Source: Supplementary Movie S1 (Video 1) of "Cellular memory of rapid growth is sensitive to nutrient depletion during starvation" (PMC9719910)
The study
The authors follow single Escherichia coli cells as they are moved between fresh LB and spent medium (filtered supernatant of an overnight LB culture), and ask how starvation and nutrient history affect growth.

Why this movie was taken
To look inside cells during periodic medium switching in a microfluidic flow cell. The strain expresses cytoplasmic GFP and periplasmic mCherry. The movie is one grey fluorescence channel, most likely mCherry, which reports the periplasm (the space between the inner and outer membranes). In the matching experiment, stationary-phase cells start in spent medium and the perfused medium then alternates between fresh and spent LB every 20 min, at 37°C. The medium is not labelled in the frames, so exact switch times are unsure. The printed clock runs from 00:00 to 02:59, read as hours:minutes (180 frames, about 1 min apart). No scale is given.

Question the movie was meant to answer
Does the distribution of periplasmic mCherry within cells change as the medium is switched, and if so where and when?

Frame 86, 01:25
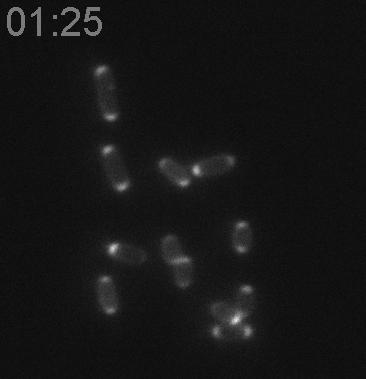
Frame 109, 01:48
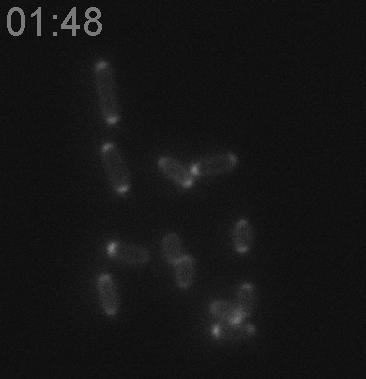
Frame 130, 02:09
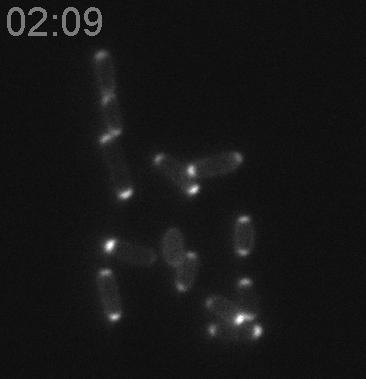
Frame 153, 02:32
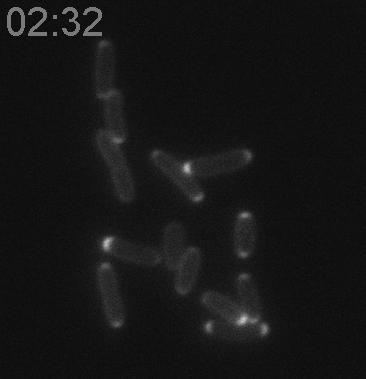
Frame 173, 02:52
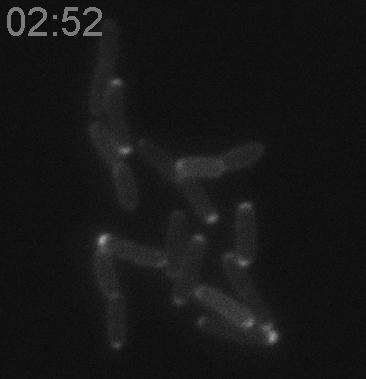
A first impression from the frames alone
Pockets gain mCherry over about 15 minutes after the step, far slower than an osmotic shock. Seen: caps sharpen near 02:02 but are stronger at 02:09 and stronger again at 02:18, while the bodies of the same cells keep dimming until some are almost invisible. The doublet's midcell pocket and the stubby cell's caps also build over several minutes after 00:41. Known: passive plasmolysis and mixing of a soluble periplasmic protein take seconds. Inference: a fast medium effect is followed by a slow process, such as gradual loss of cytoplasmic solutes or turgor, or growing envelope surplus. The retraction would then be a physiological starvation response and not simply an osmolarity step.

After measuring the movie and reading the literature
Starved bacteria fill polar pockets over several minutes
When growing E. coli are switched to used-up medium, a red protein between their two membranes keeps gathering at many cell ends for minutes rather than seconds, a time course the source paper already plots.

What cannot be tested here comes first: this movie has no cytoplasmic GFP, no frames closer than a minute and no osmolarity-matched medium, so the proposed starvation mechanism is untested.

What is seen is slow movement of a periplasmic protein. After the switch to spent medium at minute 120, raw light keeps rising in 14 of 14 cap regions. Because whole cells also brighten by 23-28% at the switch, I divided each cap by its own cell or group. That share ends above its starting value in 12 of 14 caps. It still climbs from the early to the late part of the interval clearly in 7 of 14, weakly in 5, and not in 2. So slow redistribution holds for about half the caps, including the single-capped rod and lower rod that the first reader named. Drift is negligible; a one-frame jump near frame 129 and some clipping are present but do not create the trend.

The claim that bodies keep dimming is only half right: 3 of 6 measured bodies dim, strongly in 2, and 3 brighten. Nor is there one 15-minute constant; cap time constants range from about 2 minutes to unconstrained. The slow phase repeats at all three spent-medium steps, in 7/7, 4/7 and 6/7 cells or groups. This overturned my own first impression from field-wide averages that earlier steps were fast.

The best explanation is gradual shrinkage of the cytoplasm after growth stops, on top of a fast early component. One rod shows true transfer: its body darkens as its cap gains. Shrinkage itself is inferred. An osmotic contribution is not excluded: part of the rise is early, sucrose plasmolysis runs in seconds to tens of seconds, and minute sampling cannot see that. Emptying at minute 140 is as slow as filling, which weakens slowness as a sign of starvation. Continued mCherry maturation may add light, since cell totals rise a further 16-21%.

The source paper already contains the result. I viewed all five figures. Figure 2C plots bright pixels climbing from about 1050 to 4100 over this same interval, the text speaks of 'slow shrinkage' and water efflux 'at least in part', and the introduction cites gradual cytoplasmic shrinkage. Left over are the per-cap split and one rod whose pockets seem to empty abruptly and out of step, a single case beside a touching neighbour. A useful next test is GFP and mCherry every few seconds across osmolarity-matched switches.

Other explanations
(1) Osmotic or pH step between media, followed by relaxation or hindered mCherry movement into narrow pockets: about 40% as a contributor, not excluded. For: a substantial part is early (0.50-0.71 of the share rise by frames +2 to +6 in 2 of 7 objects at minute 120, and at least 0.50 in 6 of 7 at minute 80); returns at minutes 60 and 100 are fast (tau 1.1-1.5 min, p99/mean); sucrose plasmolysis takes seconds to tens of seconds; 1-min frames cannot resolve it; no osmolarity in Methods. Against: late rise at all three steps.
(2) Continued mCherry maturation/export without dilution: about 35% as contributor to brightness. For: totals of 4 of 4 measured cells/pairs rise a further 16-21% from frames 122-124 to 136-140, and 3 of 6 bodies brighten. Against: does not by itself raise cap share or darken bodies.
(3) Gain, focus or medium-dependent brightness: accepted for part of the first-minute step (field total 473 -> 557 in one frame; opposite step at each return). Against as full cause: shares still rise in 12 of 14 caps.
(4) Bleaching: wrong sign for frames 121-140.
(5) Slow medium exchange: about 10%; the total-light step finishes in 1-3 min.

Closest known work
PMC9719910, the source (opened): same movie and time course; left as new is only the per-cap split into early and late gain and the explicit comparison with osmotic shock. PMC3325977 (opened): sucrose shock gives polar plasmolysis in seconds to tens of seconds with 15-20 min recovery; different stimulus, supplies the speed comparison. PMC9728487 (opened): mentions plasmolysis in starvation, citing Shi et al.; no mCherry kinetics. Shi et al. 2021, PMC8214708 (tried, not in the open collection): by the source's account, gradual starvation shrinkage with larger periplasm, the same phenomenon. Sutterlin et al. 2016, PMC4801249 (tried, not open): strain source and mlaA* shrinkage.

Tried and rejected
Growth-history dependence of speed: suggested by field-wide taus 3.9, 2.5 and 8.3 min but not borne out per object (minute 40: 7 of 7 still rising late, taus 4.4-8.9), so withdrawn. 'All bodies dim': 3 of 6 brighten. A universal 15-min constant: rejected. Lateral drift: none. Bleaching: wrong sign. Gain/focus as whole cause: rejected by shares, accepted in part. Share measures see the visible dissolution on return (0.567 -> 0.404), a positive control. Video_2 unsuitable as control.

